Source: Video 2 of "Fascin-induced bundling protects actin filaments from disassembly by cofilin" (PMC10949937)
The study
The authors use purified proteins (rabbit skeletal-muscle actin, mouse cofilin-1, human fascin-1), with no cells, to test how arranging actin filaments into bundles with the crosslinker fascin affects the action of cofilin, an actin-binding protein of the ADF/cofilin family, on them.

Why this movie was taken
It is the single-filament control for a companion movie of fascin bundles. Filaments were grown from spectrin-actin seeds anchored on the glass of an open chamber and aged for 15 min without fascin, in buffer with 0.2% methylcellulose (not shown). The movie starts when 80 nM mCherry-cofilin1 is added with 0.15 µM actin (10% Alexa488-labelled). The caption and printed label also list 200 nM fascin in this final mix, although the text calls the control fascin-free; this is unresolved. Yellow: actin. Blue: cofilin. Single panel, TIRF microscopy, one image every 10 s, printed clock 0 to 570 s. Scale bar 20 µm.

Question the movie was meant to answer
What happens to unbundled actin filaments, and to the cofilin signal on them, over time after cofilin is added?

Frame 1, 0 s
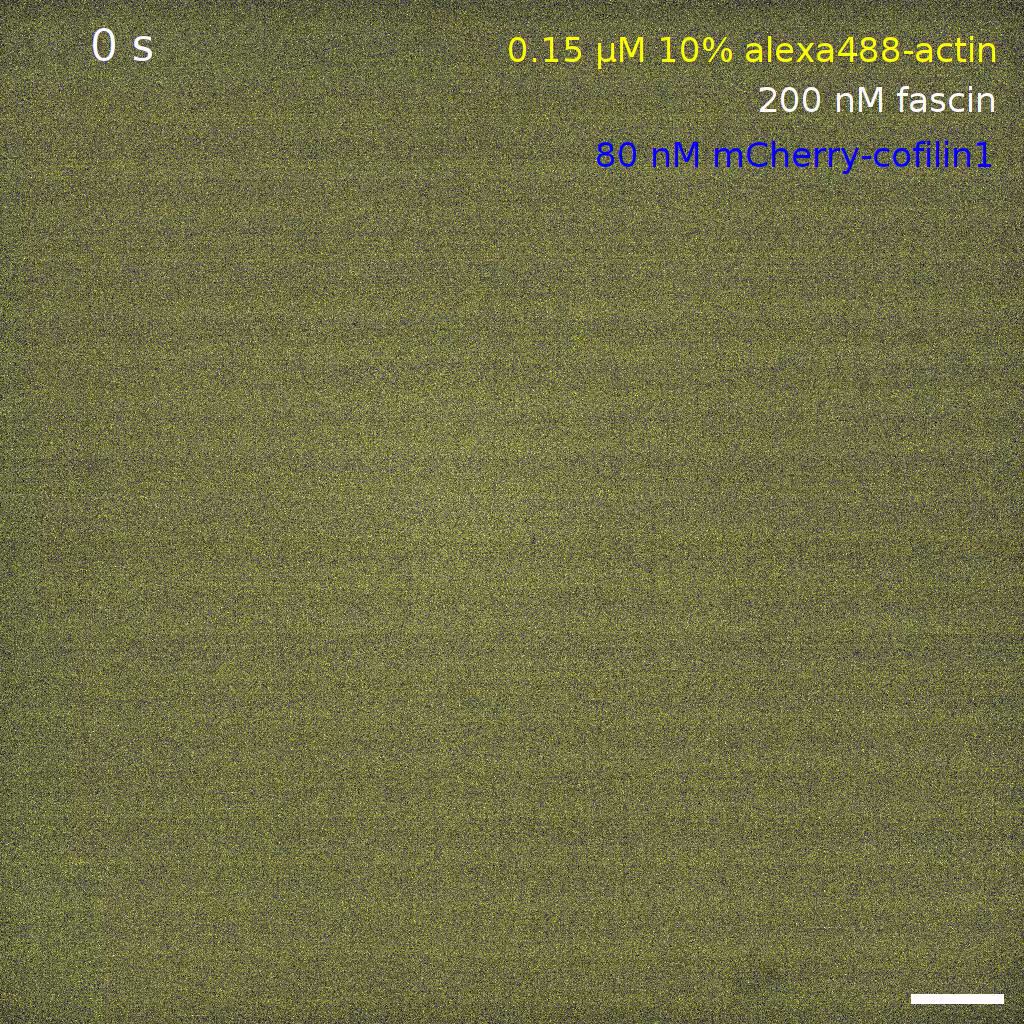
The system is a minimal actin turnover assay. Spectrin-actin seeds hold filament pointed ends on the glass, leaving the barbed ends free to exchange subunits, while methylcellulose crowds the filaments down toward the surface. During 15 minutes of ageing, most subunits should have hydrolysed their ATP and released phosphate, leaving ADP-actin, the form cofilin prefers. The 0.15 µM actin added with cofilin is close to the barbed-end critical concentration, so it should limit depolymerisation.

In other work on single filaments, cofilin binds cooperatively, building domains that shorten the helical pitch. Filaments then tend to break at the boundaries between bare and decorated segments. The experiment asks how fast this decoration and fragmentation proceeds without bundling, although the label's 200 nM fascin leaves open whether some crosslinking could begin now.

At 0 s, neither actin filaments nor cofilin domains can be resolved, and the field holds only diffuse, grainy signal. This does not show that filaments are absent, since they were grown beforehand. Probably the surface is out of focus just after the mix was added, or fluorescence from unbound protein masks them. Starting filament length, density and decoration therefore cannot be read from this frame.

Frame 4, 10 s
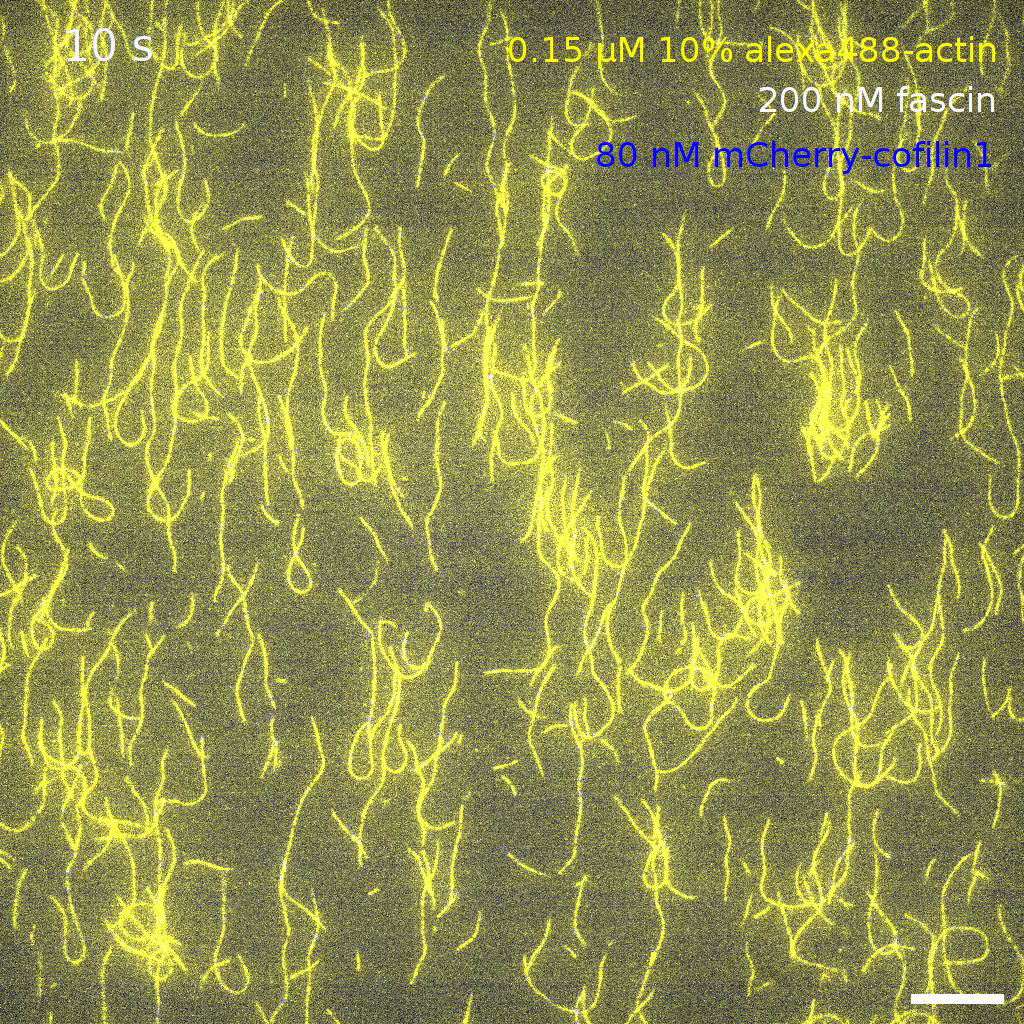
The actin filaments were already assembled. Even at full elongation, 0.15 µM actin would add only tens of nanometres in 10 s, yet many filaments here run for tens of micrometres. This supports the earlier reading that the surface was out of focus or masked at 0 s, so their appearance is not growth.

Most filaments are thin and separately traceable, and many bend into loops, as flexible single filaments can. Their shared orientation probably reflects flow while solutions were exchanged, with methylcellulose holding them near the glass. Some gather in dense tangles, where overlap cannot be distinguished from crosslinking.

Cofilin decoration is just starting: a few small pale spots, where mCherry-cofilin1 overlaps actin, dot otherwise bare filaments. These are probably young cooperative domains on aged ADP-actin, though some are close to the noise. Short pieces also lie between the long filaments, but without an earlier readable frame they cannot be attributed to severing rather than to short growth or handling breakage.

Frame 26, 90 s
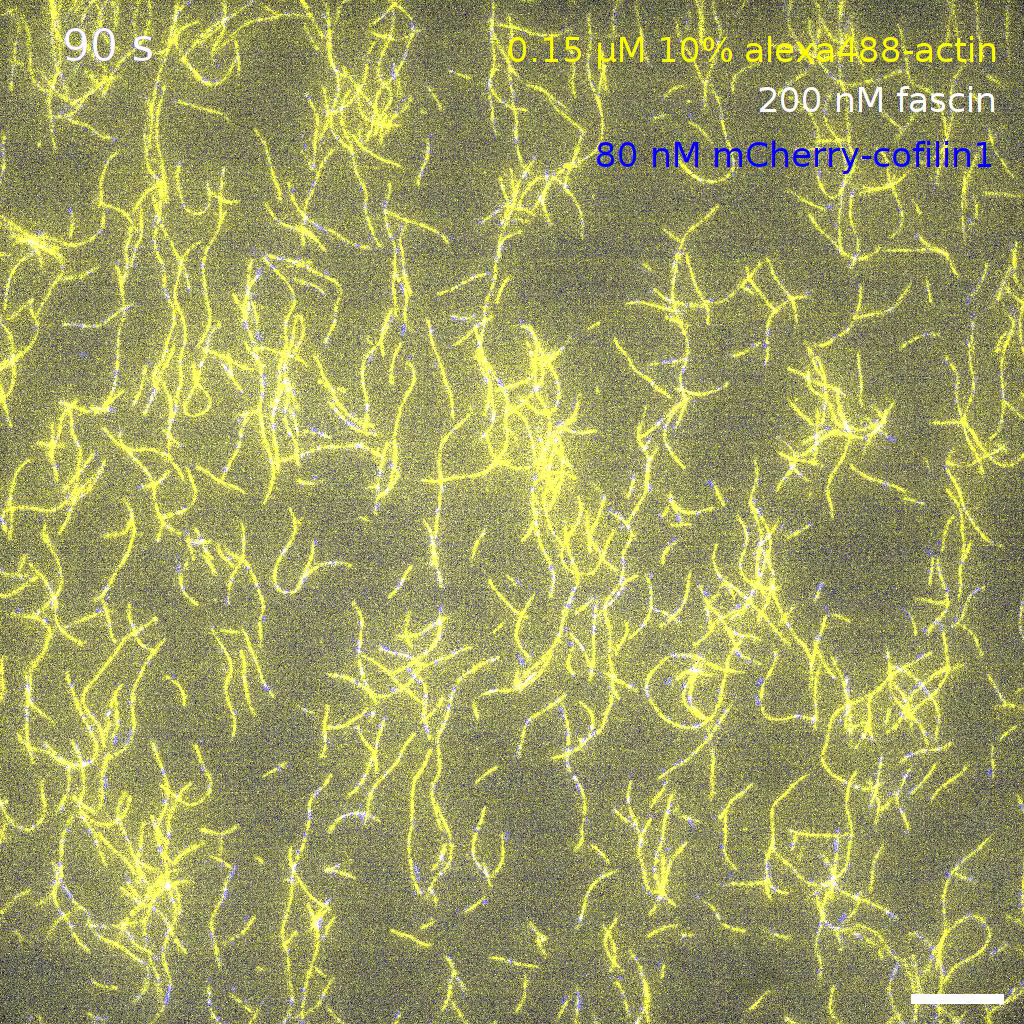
Cofilin is now decorating the aged filaments, and they are beginning to fragment. The sparse mCherry-cofilin1 spots at 10 s have multiplied steadily into rows of dots and short pale stretches separated by bare actin, and roughly a quarter to a third of the filament length is now marked. This supports the cooperative-domain reading: new domains nucleate at many sites while some existing ones probably lengthen, which multiplies the boundaries where severing is favoured.

Over the same interval, many long filaments give way to shorter pieces and the dense tangles loosen, as expected if cuts free their strands. The average traced piece falls from about 14 to 10 µm. Filaments shift between images, so few individual breaks can be assigned to a particular domain. One closed loop opens between 70 and 90 s by uncrossing, not severing, since its whole contour continues unbroken into an open hook.

The total visible filament length is essentially unchanged, so fragmentation is running ahead of any net disassembly, with methylcellulose probably keeping fragments near the glass. Filaments show no clear zippering into bundles, which argues against strong fascin crosslinking so far but does not settle whether fascin is present.

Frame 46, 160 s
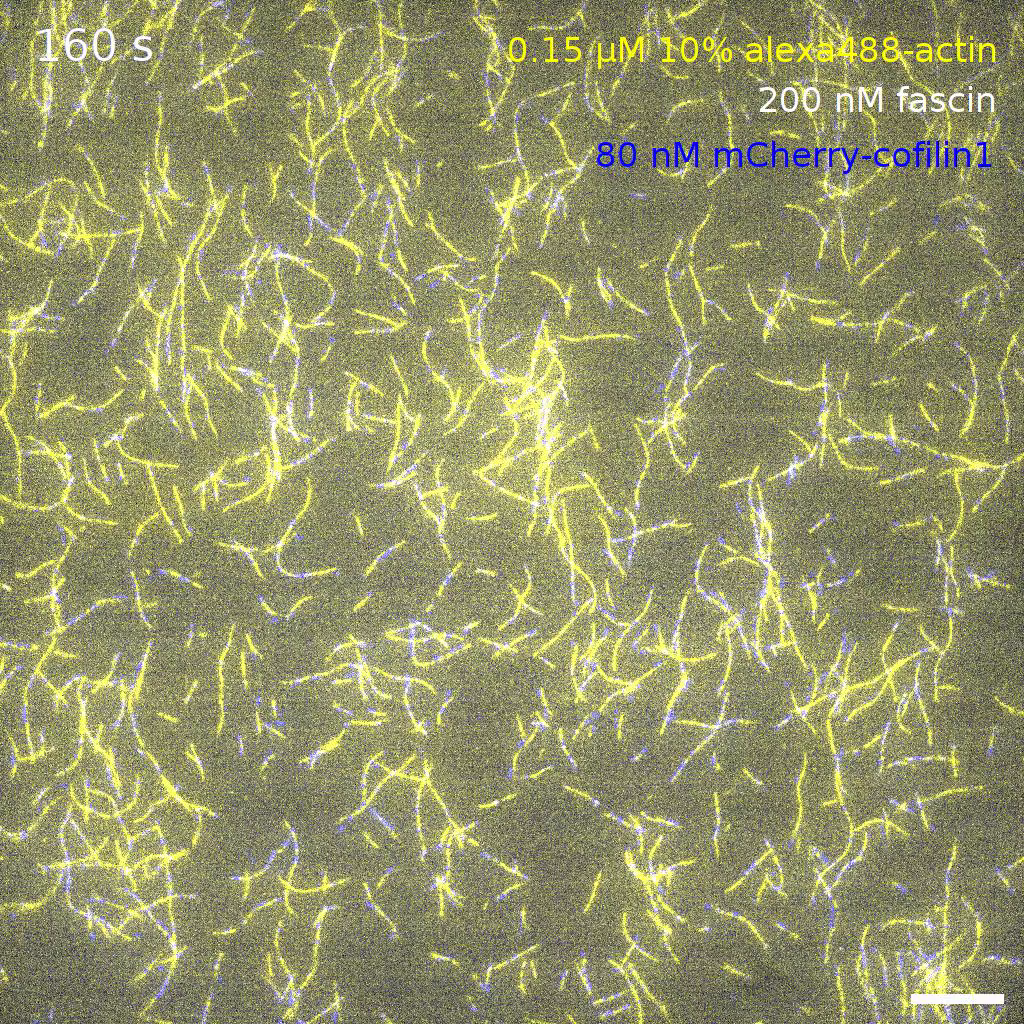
Fragmentation and cofilin decoration continue together. The mCherry-cofilin1 dots have become denser and in places merged into longer pale stretches, so domains are probably lengthening as new ones nucleate. Some 40-50% of the filament length is now marked, and boundaries between bare and decorated actin have become very common, near 30 per 100 µm of filament, which leaves many sites open to severing. Individual cuts stay hard to assign. The hooked filament left by the opened loop seems to shed a cofilin-speckled tail by 110 s, but that tail was probably a neighbour that had been lying across the loop, so this parting is not evidence of a cut.

Most actin now lies in shorter, variously oriented pieces, as expected once cuts release strands from their anchored seeds. Decoration is uneven: some fragments are nearly bare while others are speckled throughout, probably reflecting chance nucleation and, possibly, younger subunits that bind cofilin poorly. In the most decorated pieces actin looks dim, perhaps because bound cofilin lowers Alexa488 fluorescence, so this dimming alone does not show subunit loss. Zippering into bundles is still not evident.

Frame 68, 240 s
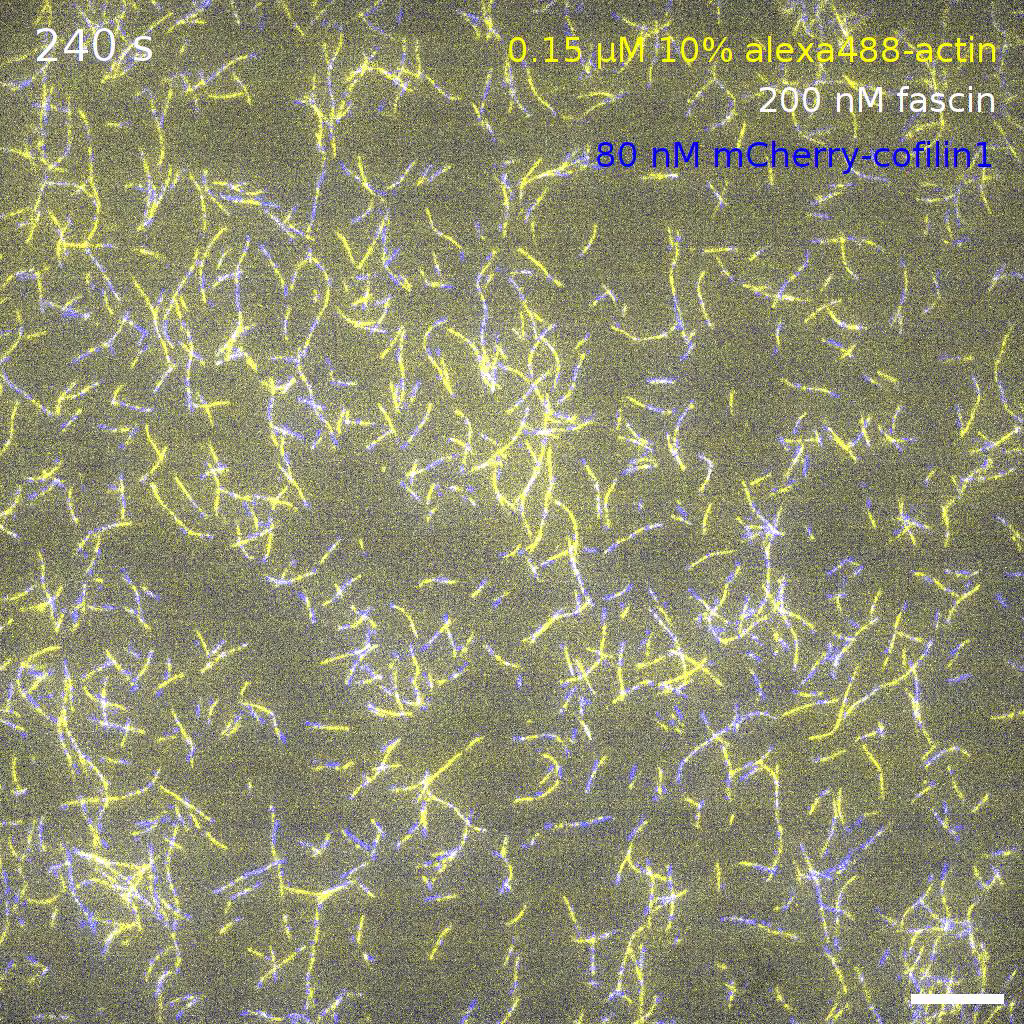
Severing keeps pace with cofilin spreading, so the filaments become both shorter and more heavily decorated. Most actin now lies in pieces roughly 4 to 10 µm long, although some filaments of about 20 µm survive. One group of long, roughly parallel filaments that was still traceable near 200 s has become mostly scattered short pieces by 240 s, and the central tangle has thinned. Each cut also makes new ends from which subunits or drifting fragments can leave, and the total visible filament length has now begun to fall, by about 7% since 160 s.

mCherry-cofilin1 domains have lengthened from dots into continuous stretches, and some pieces now show mainly cofilin. Their neighbours, and even adjoining segments, keep bright actin, and bare segments are as bright as at the start, so uniform photobleaching cannot explain this local dimming; quenching or energy transfer to mCherry probably contributes. In other work, fully decorated filaments resist severing because they lack boundaries, but here many pieces remain mixed and breakable. Bare stretches several micrometres long are too long to be growth since cofilin was added, given the low actin concentration. Bundling is still not evident.

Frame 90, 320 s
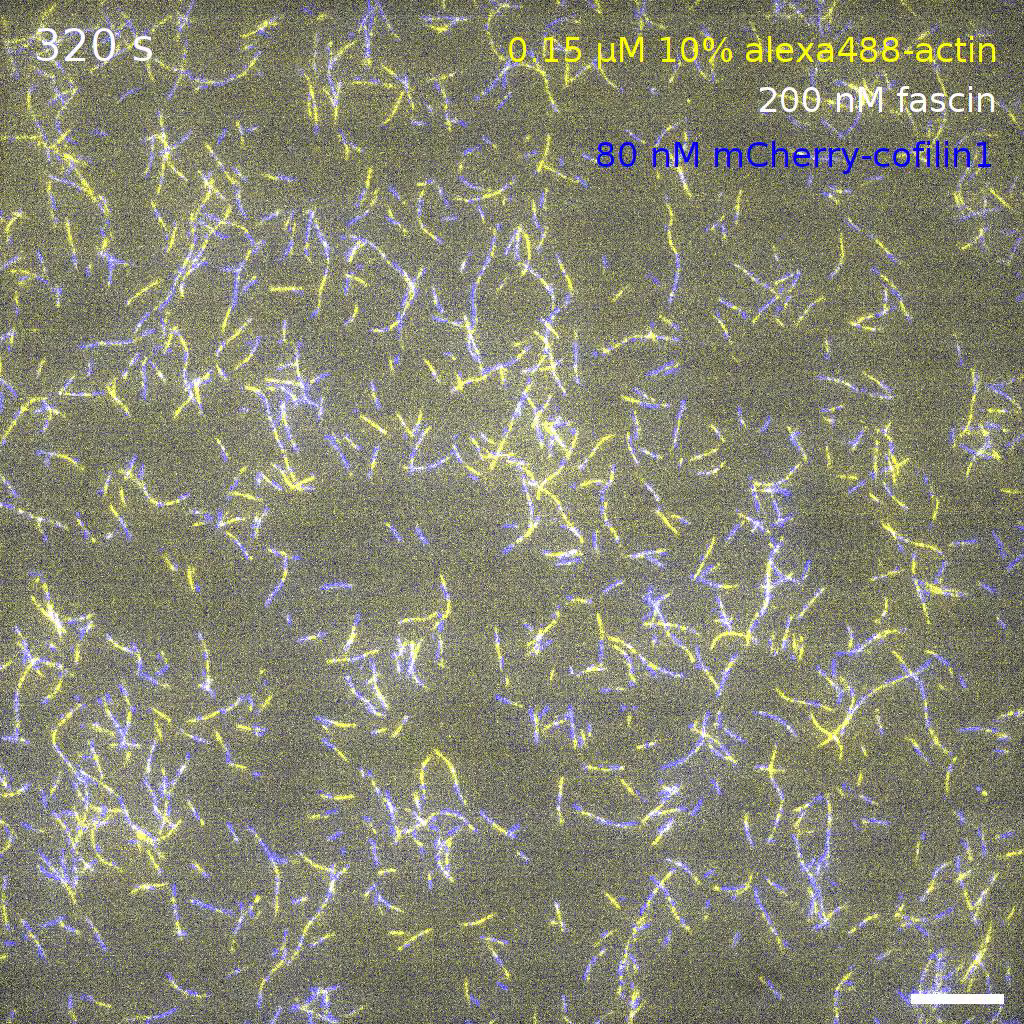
Cofilin is converting the remaining bare actin, and the balance is shifting from mixed filaments toward mostly decorated fragments. More pieces now show mCherry-cofilin1 along most of their length, while bright actin persists mainly as short stretches, often joined to a decorated one. This is expected if existing domains lengthen and merge, leaving less bare lattice for new ones, and boundaries are indeed becoming scarcer along the filaments.

Severing continues. A J-shaped filament, one smooth curve at 250 s, shows an offset corner at 260 s and has lost its bend by 270 s. The gap opens in its actin-rich bend near a small cofilin spot, away from the long decorated stretch, which fits a cut beside a small domain, although two filaments parting end to end could look the same. Some filaments over 10 µm remain, including heavily decorated ones.

The system is also losing visible filament, about 13% of the total length since 240 s. Alexa488 dimming cannot account for this, because cofilin-marked pieces are counted too. Spread over the pieces present, the loss equals roughly 5 subunits per second each, well within the rates that saturating ADF causes at filament ends in other work (PMC5505869), so depolymerisation is plausible, but fragments escaping the surface could contribute. Fragments still show no clear zippering into bundles.

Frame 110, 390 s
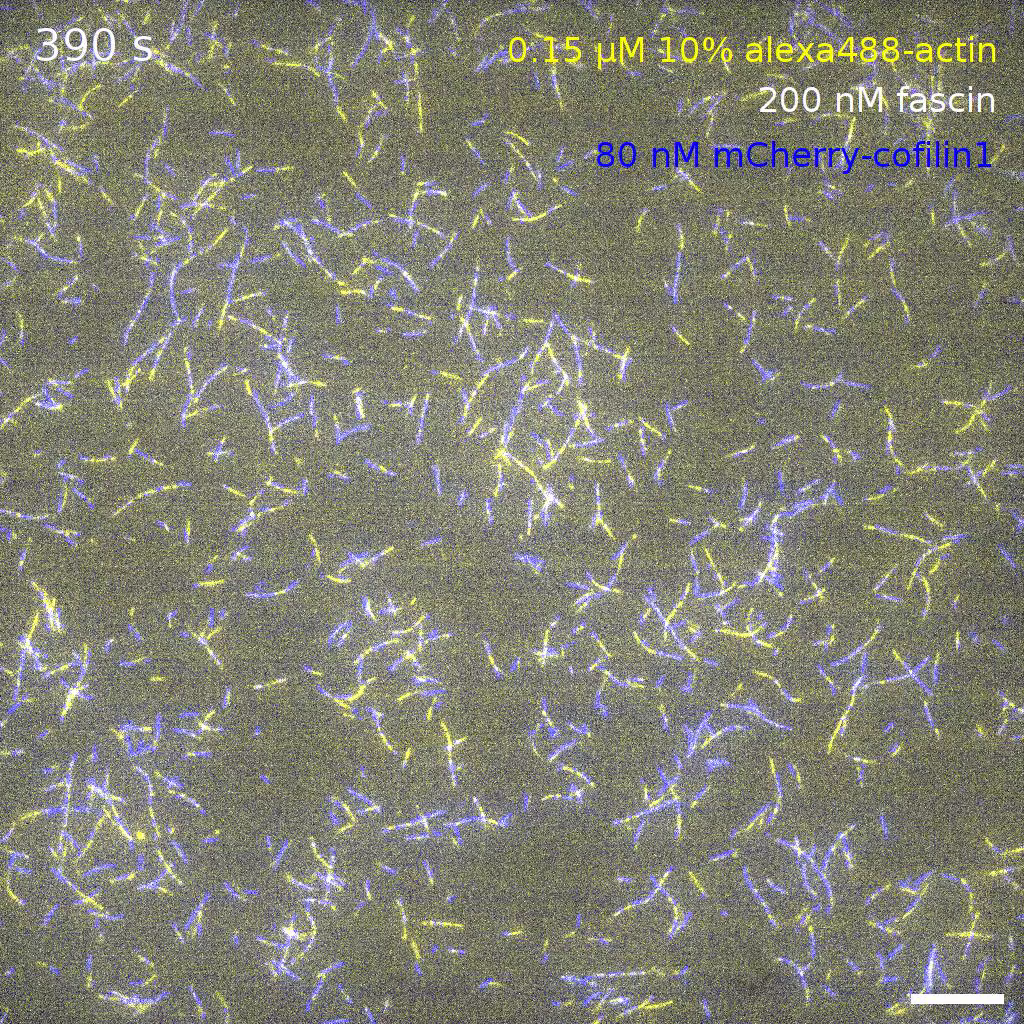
Cofilin continues to take over the remaining bare actin as severing grinds the filaments down, with no abrupt change in pace. By 390 s mCherry-cofilin1 dominates more of the fragments, while bright actin is mostly confined to short pieces or to one end of a mixed piece. Many fragments are now roughly 3 to 8 µm long, and the lower-left tangle is more open than at 320 s. The surviving actin-rich stretches keep some domain boundaries available, though fewer than before, so further cuts remain possible.

Most fragments change position and orientation between images, as expected for pieces cut from their seeds but confined near the glass by methylcellulose. A few clusters stay in place, probably held by seeds or surface contacts. Decorated filaments approaching 20 µm also persist, consistent with saturated lattice resisting severing, though end-to-end overlap could mimic length. A few decorated pieces lie side by side near the lower edge, but crowding could align them without fascin crosslinks. Visible filament length falls by a further tenth or so. Depolymerisation from the many new ends probably contributes, but escape of fragments from the surface cannot be excluded.

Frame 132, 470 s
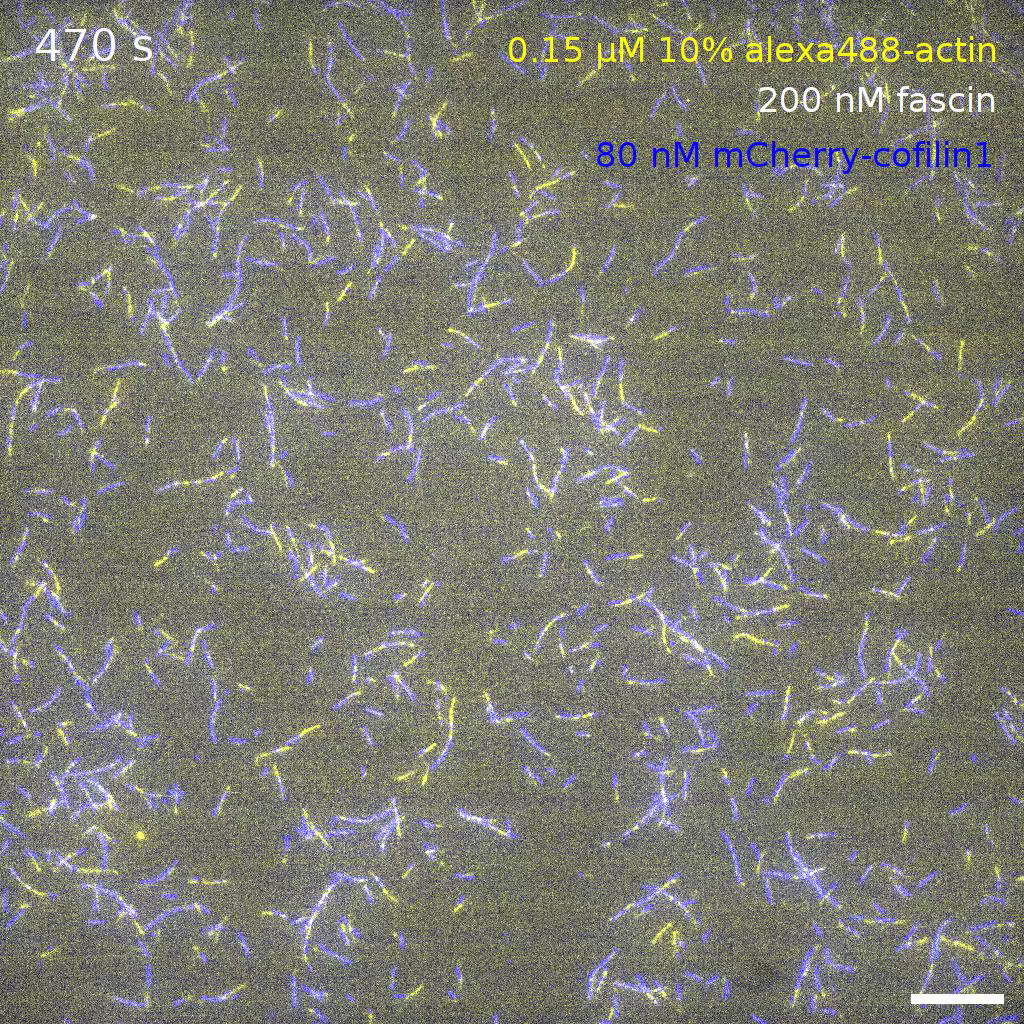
Cofilin is still converting the remaining bare actin, but the fragments now change more in composition than in length. mCherry-cofilin1 dominates most pieces by 470 s, including the central group, which was much richer in actin at 390 s. Many pieces are still roughly 3 to 8 µm long, while boundaries between bare and decorated actin have thinned out by about a fifth. This fits slower severing as boundaries disappear, although I cannot count cuts through the continual reshuffling. An immobile actin-containing spot near the lower-left tangle shows that the pieces really move over the glass and the field is not simply drifting.

Some short fragments remain almost bare. A short piece offers cofilin few sites, so it can probably escape domain nucleation by chance. A curved, mixed filament about 15 µm long can be followed left of the lower centre from about 420 s, with one end decorated and the other rich in actin, so a boundary does not always lead to a quick cut. Side-by-side pieces do not visibly build into growing bundles. Visible filament length and the number of free ends both decline, so whole pieces are dissolving or leaving the surface.

